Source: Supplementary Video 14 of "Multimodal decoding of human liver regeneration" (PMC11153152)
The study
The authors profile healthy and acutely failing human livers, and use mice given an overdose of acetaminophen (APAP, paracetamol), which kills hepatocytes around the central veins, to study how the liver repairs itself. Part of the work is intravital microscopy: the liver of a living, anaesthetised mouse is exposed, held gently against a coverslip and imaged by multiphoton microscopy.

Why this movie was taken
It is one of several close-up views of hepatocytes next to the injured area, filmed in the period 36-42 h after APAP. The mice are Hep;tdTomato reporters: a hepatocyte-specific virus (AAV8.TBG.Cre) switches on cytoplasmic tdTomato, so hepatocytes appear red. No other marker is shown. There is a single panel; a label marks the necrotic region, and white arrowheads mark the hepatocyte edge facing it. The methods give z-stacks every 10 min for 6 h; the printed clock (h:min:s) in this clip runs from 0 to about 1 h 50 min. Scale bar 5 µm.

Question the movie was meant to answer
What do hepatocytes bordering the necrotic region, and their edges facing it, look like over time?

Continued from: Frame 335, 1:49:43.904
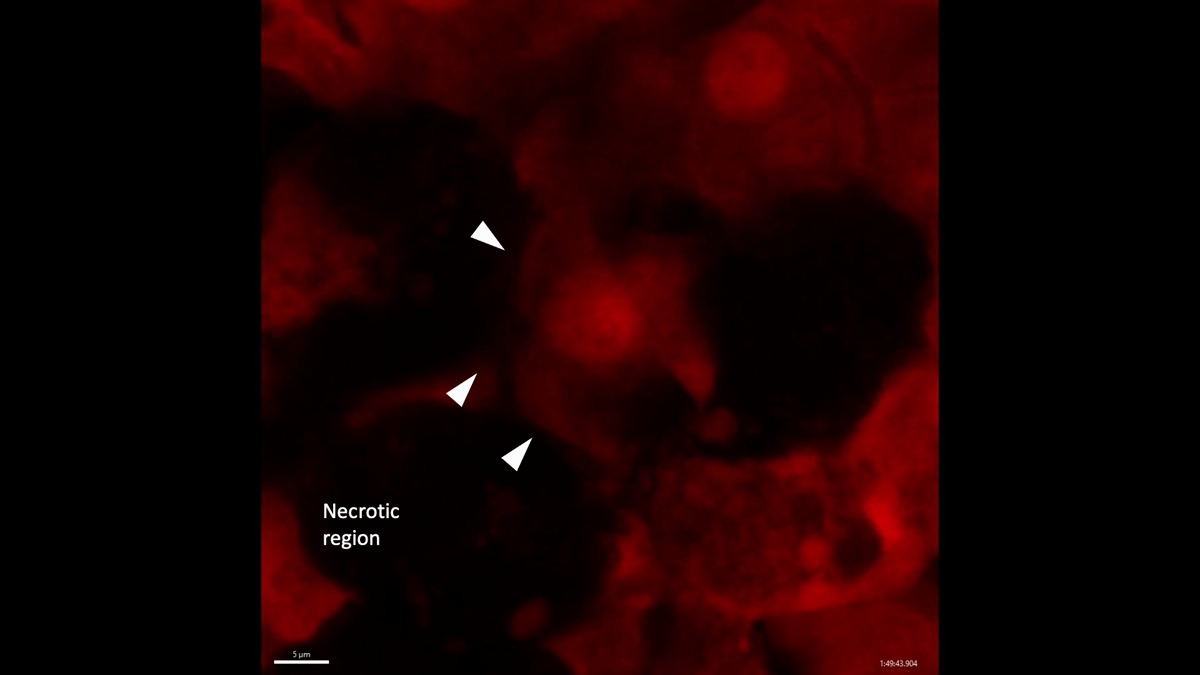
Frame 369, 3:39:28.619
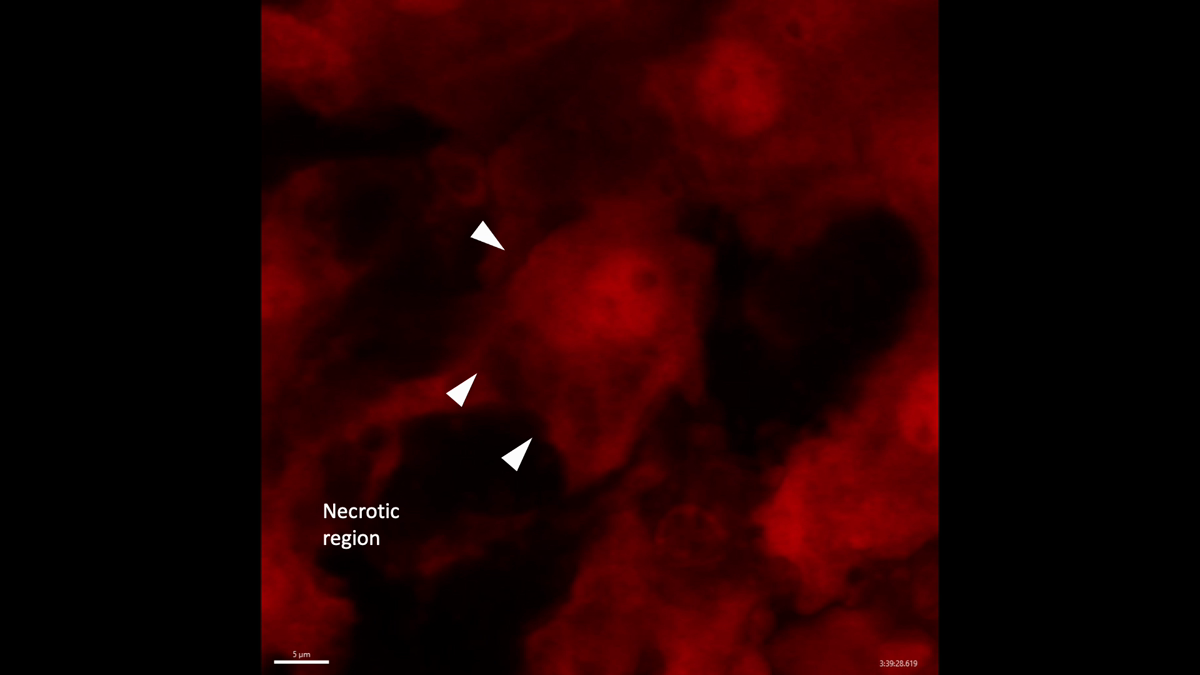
The replay shows the border hepatocytes closing around the injury more than marching into it. Between about 2:00 and 2:50, diffuse tdTomato signal below the process sharpens into thin bands, and by 3:40 they partly enclose a rounded dark space about 16 by 10 µm. Hepatocyte processes may be wrapping a corpse or fluid-filled gap, although a shift in depth could reveal existing rims. The marked hepatocyte's lower end, filled in by 2:10, wedges between that space and the failing neighbour without further lasting advance.

That neighbour still has a smooth outline at 2:10–2:30, though its condensed nucleus is no longer visible, so nuclear loss or drift out of focus precedes any loss of its boundary. The bright hepatocyte's front then occupies part of its place.

I suggested a bleb at the marked cell's inner tip, but a rounded body lies there at every time point to 3:40, when it is dim. Dynamic blebs in other cells usually last minutes, so a shed fragment or an out-of-plane process fits better.

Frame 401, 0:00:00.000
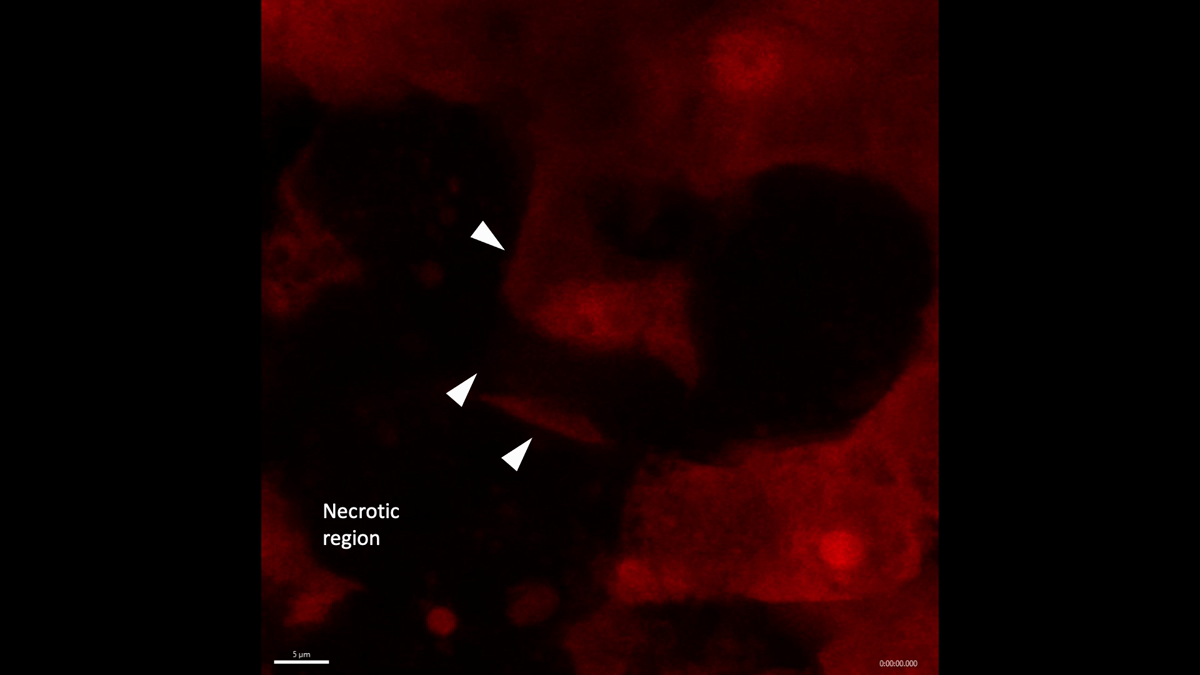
The border hepatocytes end this replayed stretch pressed against one another rather than facing open necrosis. Between about 3:50 and 4:30 vacuolated, tdTomato-positive cytoplasm fills the dim area beside the marked hepatocyte, leaving mainly a narrow slit along its edge. The upper neighbour's nucleus keeps roughly its size and nucleoli, so drift alone is unlikely to explain this, although the marked cell's second nucleus emerging shows the plane is not perfectly fixed. Contact probably helps hold the marked cell in place, as contact inhibition does in other epithelia; without a junction marker, resealing remains a guess.

The rounded dark space below stays about 15 by 9 µm through 5:09. My phrase "closing around the injury" should therefore mean bordering it: hepatocytes line this space but do not shrink it. A corpse or fluid may hold it open.

A dim rounded body becomes clearer inside the large dark space behind the marked cell, perhaps a hepatocyte process. The clock's reset is again a replay, not regression.

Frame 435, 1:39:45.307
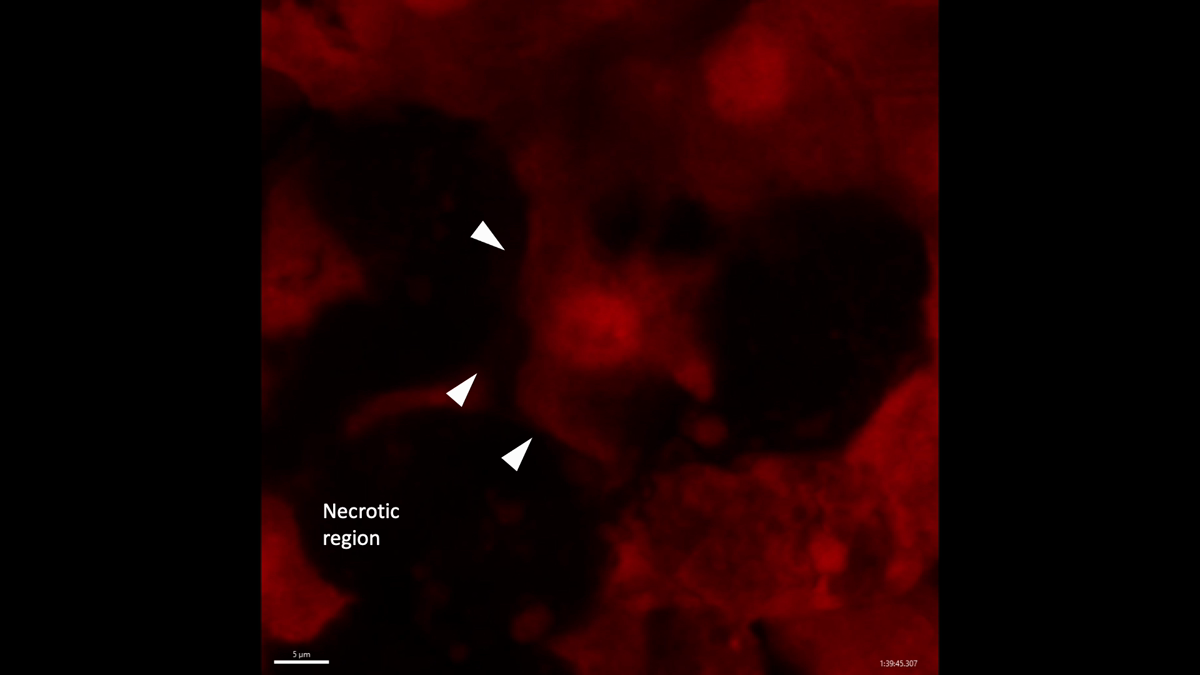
This replay confirms that the degenerating lower hepatocyte remodels inside before it loses its outline. Small hollow bodies, probably blebs or vacuoles, line its corner nearest the injury by 0:20-0:30, well before the whole cytoplasm becomes a mesh. By 1:40 its nucleus is angular, with thin cytoplasmic strands at its corners and a dark space alongside. Enlarging vacuoles may therefore be stretching and squeezing the nucleus, so I should not have counted its angular shape as evidence of condensation.

The 13 µm process brightens along its length and arches over a rounded dark area roughly 20 µm across, about the size of a hepatocyte. It may be draped over a dead cell, although simultaneous brightening also fits a process entering the focal plane. Hepatocytes across the necrotic region look fuller, but their fronts barely advance, so their brightening is not evidence of migration. One bright round body is lost from view by 0:50, through clearance or drift.

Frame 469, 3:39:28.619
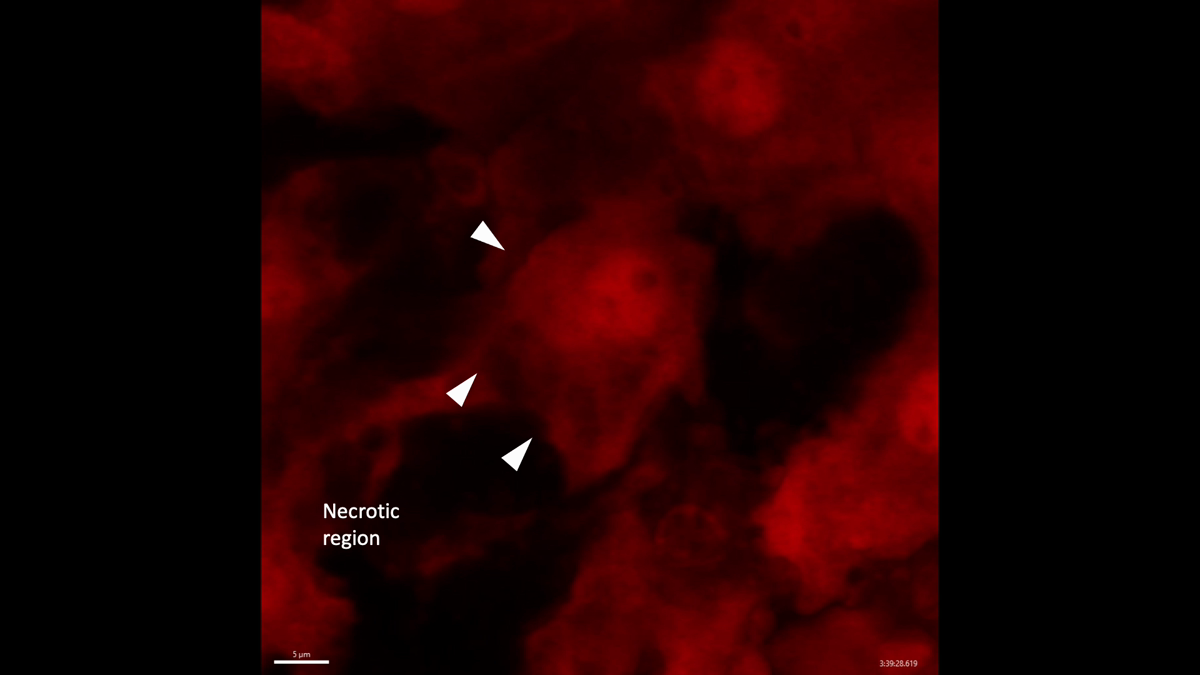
The bright lower hepatocyte reshapes its edge while its body stays anchored. Its nucleus is visible at the far side of the cell from about 2:10 and barely shifts through 3:40, even as the front swings by several micrometres. The cell is therefore spreading or probing locally, not crawling as a whole. The arms that cup its failing neighbour at 2:10 have small dark cores, so they could be vacuole-bearing blebs as readily as actin-driven protrusions; a broader, more solid front replaces them by 2:50.

The marked hepatocyte also changes shape in place, from an irregular outline at 2:10 to a smoother, rounded upper body by 3:30. Cortical tension could round it, but its second nucleus appears together with the new outline, so a deeper or shallower section may contribute.

I called the two dark spaces above its nucleus lipid droplets or vacuoles. From 2:20 one opens into the large dark space, so that one is probably an extracellular recess.

This is another replay.

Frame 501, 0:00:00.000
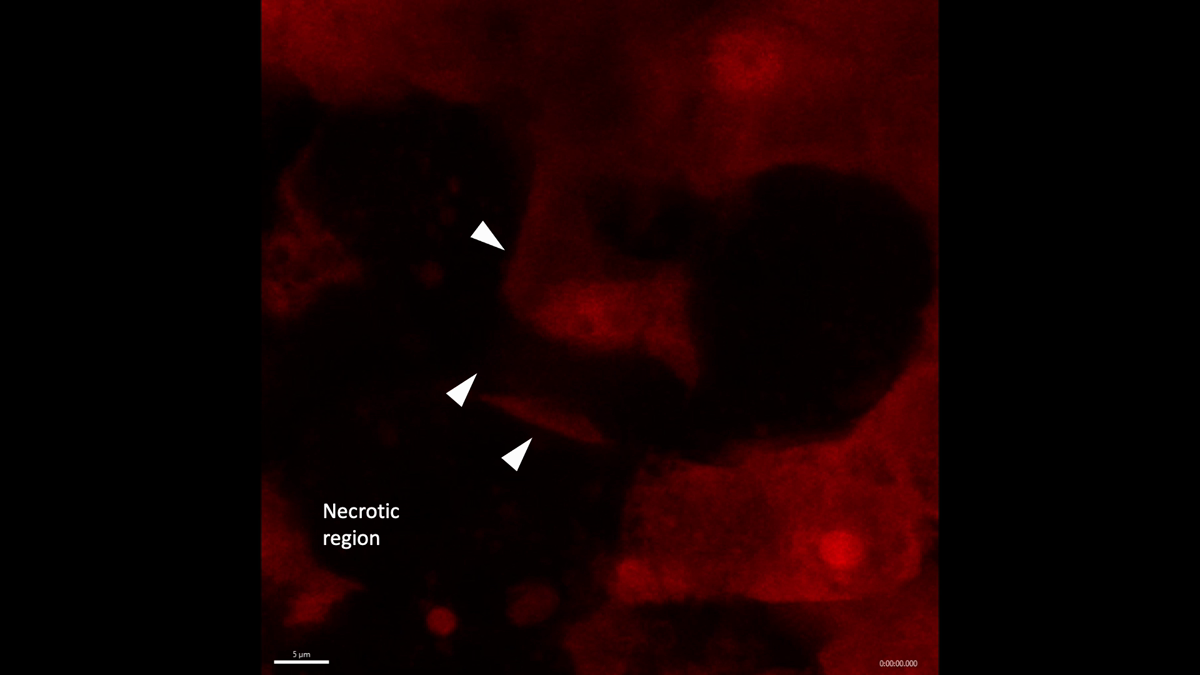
The bright lower hepatocyte probably brings a second nucleus into its reshaping front, or covers a neighbour that never died. A diffuse nuclear profile, about 5 µm wide, shows near the front from about 4:20 to 4:50 while the far-side nucleus remains visible. It lies about 4–5 µm from where the failing neighbour's 4 µm nucleus sat in the opening frames. A binucleate cell spreading forward would explain this; so would that neighbour persisting at another depth, though the match of place and size is loose. I inferred an anchored cell body from the far-side nucleus alone, so that claim is too strong, and the neighbour's death is again uncertain.

By 5:09 the front is straight and this second nucleus is indistinct, so cortical tension and a changed optical section remain hard to separate. Beside it, the rimmed body becomes less distinct as tdTomato-positive cytoplasm closes in below it, perhaps through compression or engulfment. The final return to zero restarts the clip.

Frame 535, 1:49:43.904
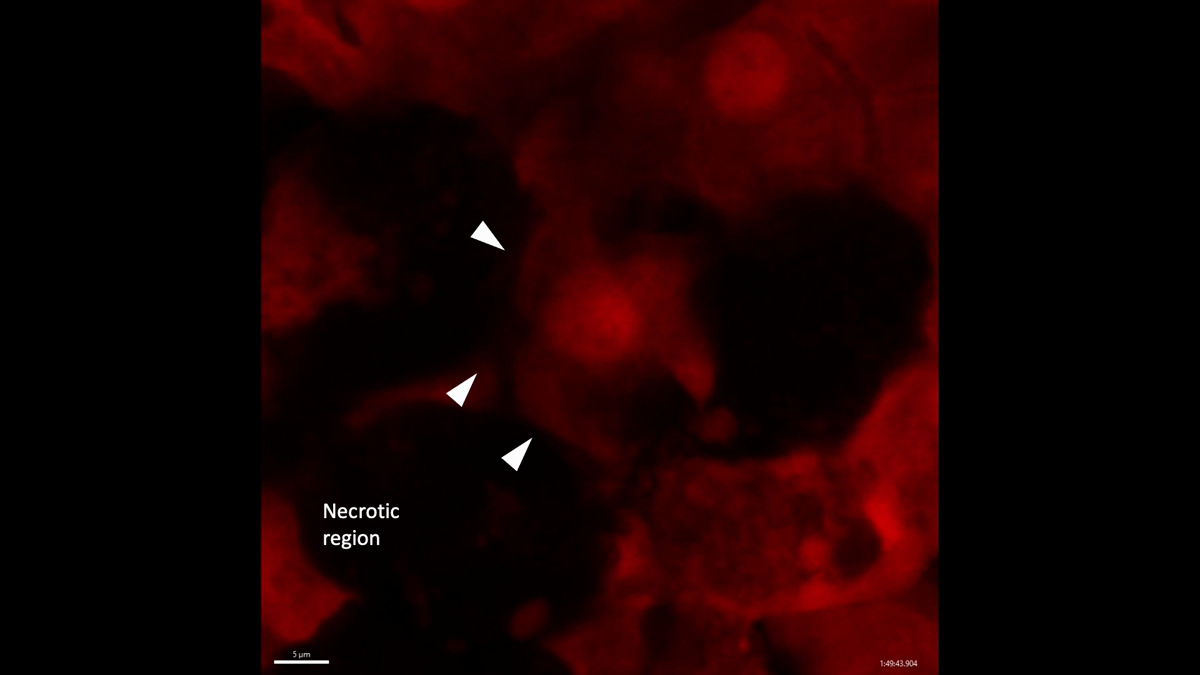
The degenerating lower hepatocyte probably has its nucleus pushed aside late in this replayed stretch. Until about 1:30 the nucleus moves only with the tissue; by 1:50 it lies 2–3 µm closer to the necrotic region, smaller and dimmer, with about half of that shift made by 1:40. The void beside it moves the same way by about 2 µm, so the two travel together, with the bright cap of the adjoining hepatocyte behind them. The upper neighbour's and marked cell's nuclei make no matching sideways shift, so tissue drift alone does not explain it. The adjoining hepatocyte pressing forward could displace both, as could an unlabelled cell, although the smaller body could be a different structure at another depth.

Away from the injury, thin dark seams become visible in the upper hepatocytes by 1:30–1:50, one curving past the upper neighbour's nucleus. They are probably cell borders or bile canaliculi, which exclude cytosolic tdTomato. Their appearance as nuclei sharpen suggests a changed optical section, so part of the border filling remains suspect as well.

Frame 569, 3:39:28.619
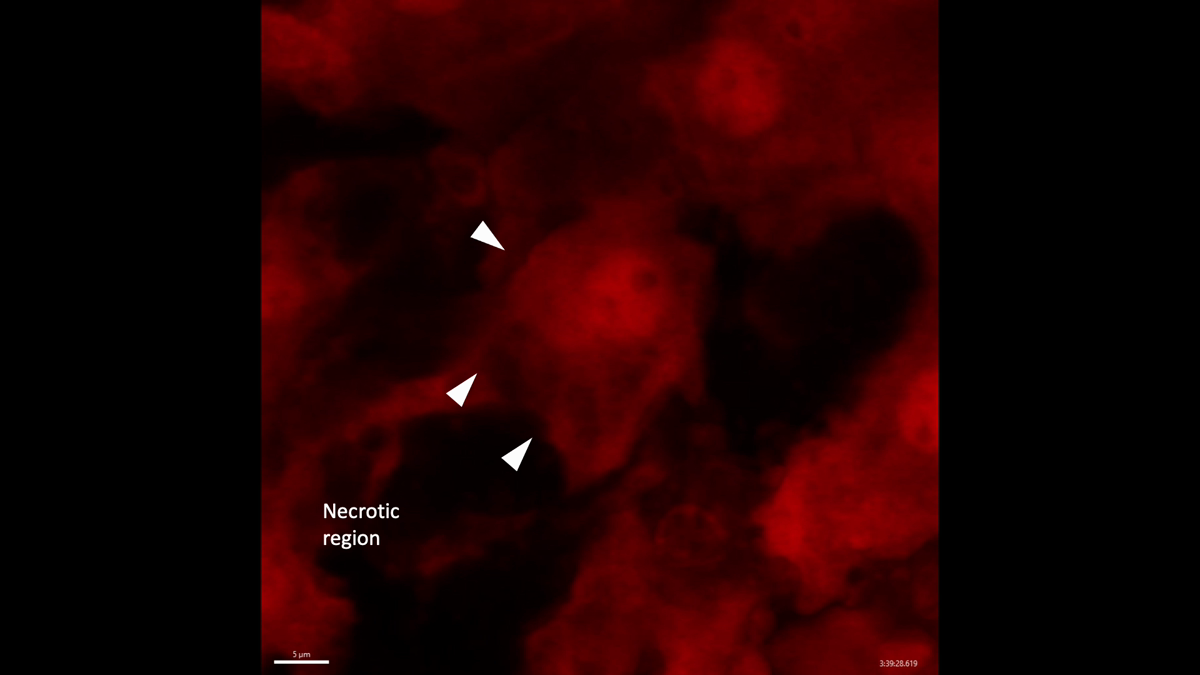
The failing hepatocyte shows itself as a rounded compartment, about 14 µm across, walled off from the bright hepatocyte, rather than as a cell continuous with it. At 2:10 its smooth border passes close to where the supposed condensed nucleus lay at 1:50, and the round void has become a small triangular gap outside that border, between the two hollow arms. The gap blurs at 2:20 but is sharp again at 2:30, about 3 by 2 µm, so that brief loss was probably a change of depth. I called the void a possible swollen vacuole; a shrinking intercellular space now fits better, and the "nucleus" may have been a fragment or bleb in that seam.

The bright hepatocyte then occupies the seam with a broad front by 2:50. At 3:00 a thin, faint strand, roughly 8 µm long, reaches from it toward the rounded body at the marked cell's tip; by 3:10 only a dot about 1.5 µm wide remains there. A process probably retracted or broke up, though drift could also remove it. Bumps about 1 µm wide line the front by 3:10–3:40, fitting short protrusions or microblebs. This is still replayed footage.

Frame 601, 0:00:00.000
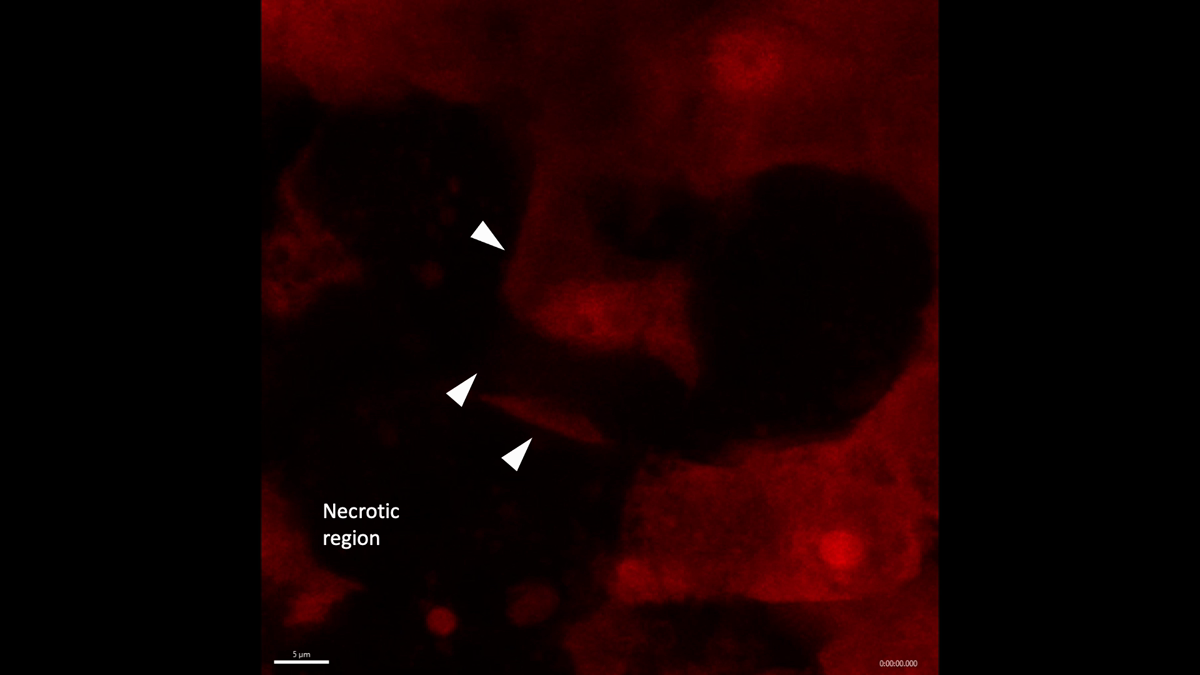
The marked hepatocyte's base loses its outline against cytoplasm beside it, rather than clearly spreading into free space. At 3:39–4:09 its lower end is a narrow wedge bordered by a dark slit, and a separate tdTomato-positive band already lies across that slit. As the slit fades at 4:19 the base looks broader by about 4–5 µm; by 4:59 the outer part has dimmed and a shallow slit is visible again. Two hepatocytes pressing together or overlapping in depth would explain this best, and the marked cell's second nucleus clears over the same interval, so a changed optical section may contribute.

The rimmed body barely moves, while tdTomato-positive lobes crowd in below it. On its other side an unlabelled lens-shaped gap, roughly 5 by 3 µm, persists from about 3:49 and sharpens. Fluid may be held there as neighbours reshape, or an unlabelled cell may occupy it; compaction alone does not describe this seam. The final zero is the clip restarting.

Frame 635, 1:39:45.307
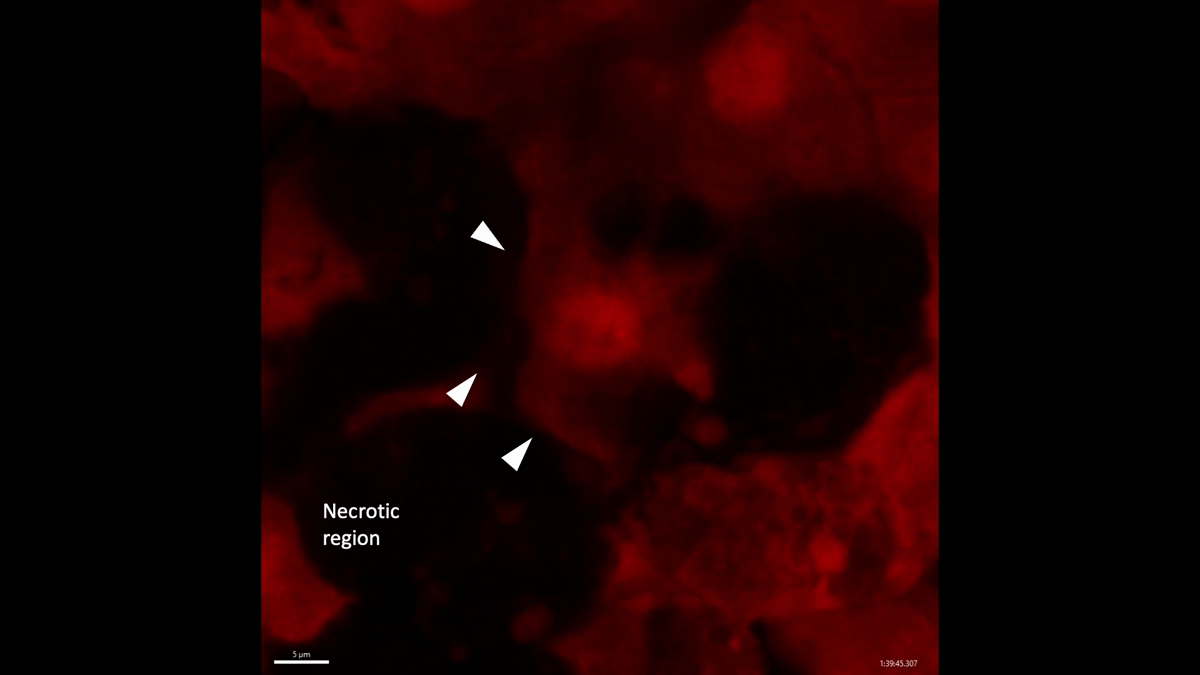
The failing lower hepatocyte may enclose a remnant of a dead cell rather than hold its own condensing nucleus. By 0:20 the bright body, about 4 µm wide, lies inside a faint rounded outline some 11-13 µm across, with a tdTomato-positive crescent along the far side. The crescent thickens through 1:10 as the space beside the body clears, and by 1:40 it has broken into patches around an angular body tethered by strands. Engulfment of an apoptotic body would explain that layout, as would a shrinking cell inside its old outline; no membrane or DNA marker can decide. My reading of nuclear condensation was therefore too firm.

The upper neighbour's nucleus nearly disappears at 0:20, then returns and broadens, so the optical section probably moved both ways. The crescent persists as that nucleus recovers, making a brief focus shift an incomplete explanation. This is replayed footage, not a new injury.

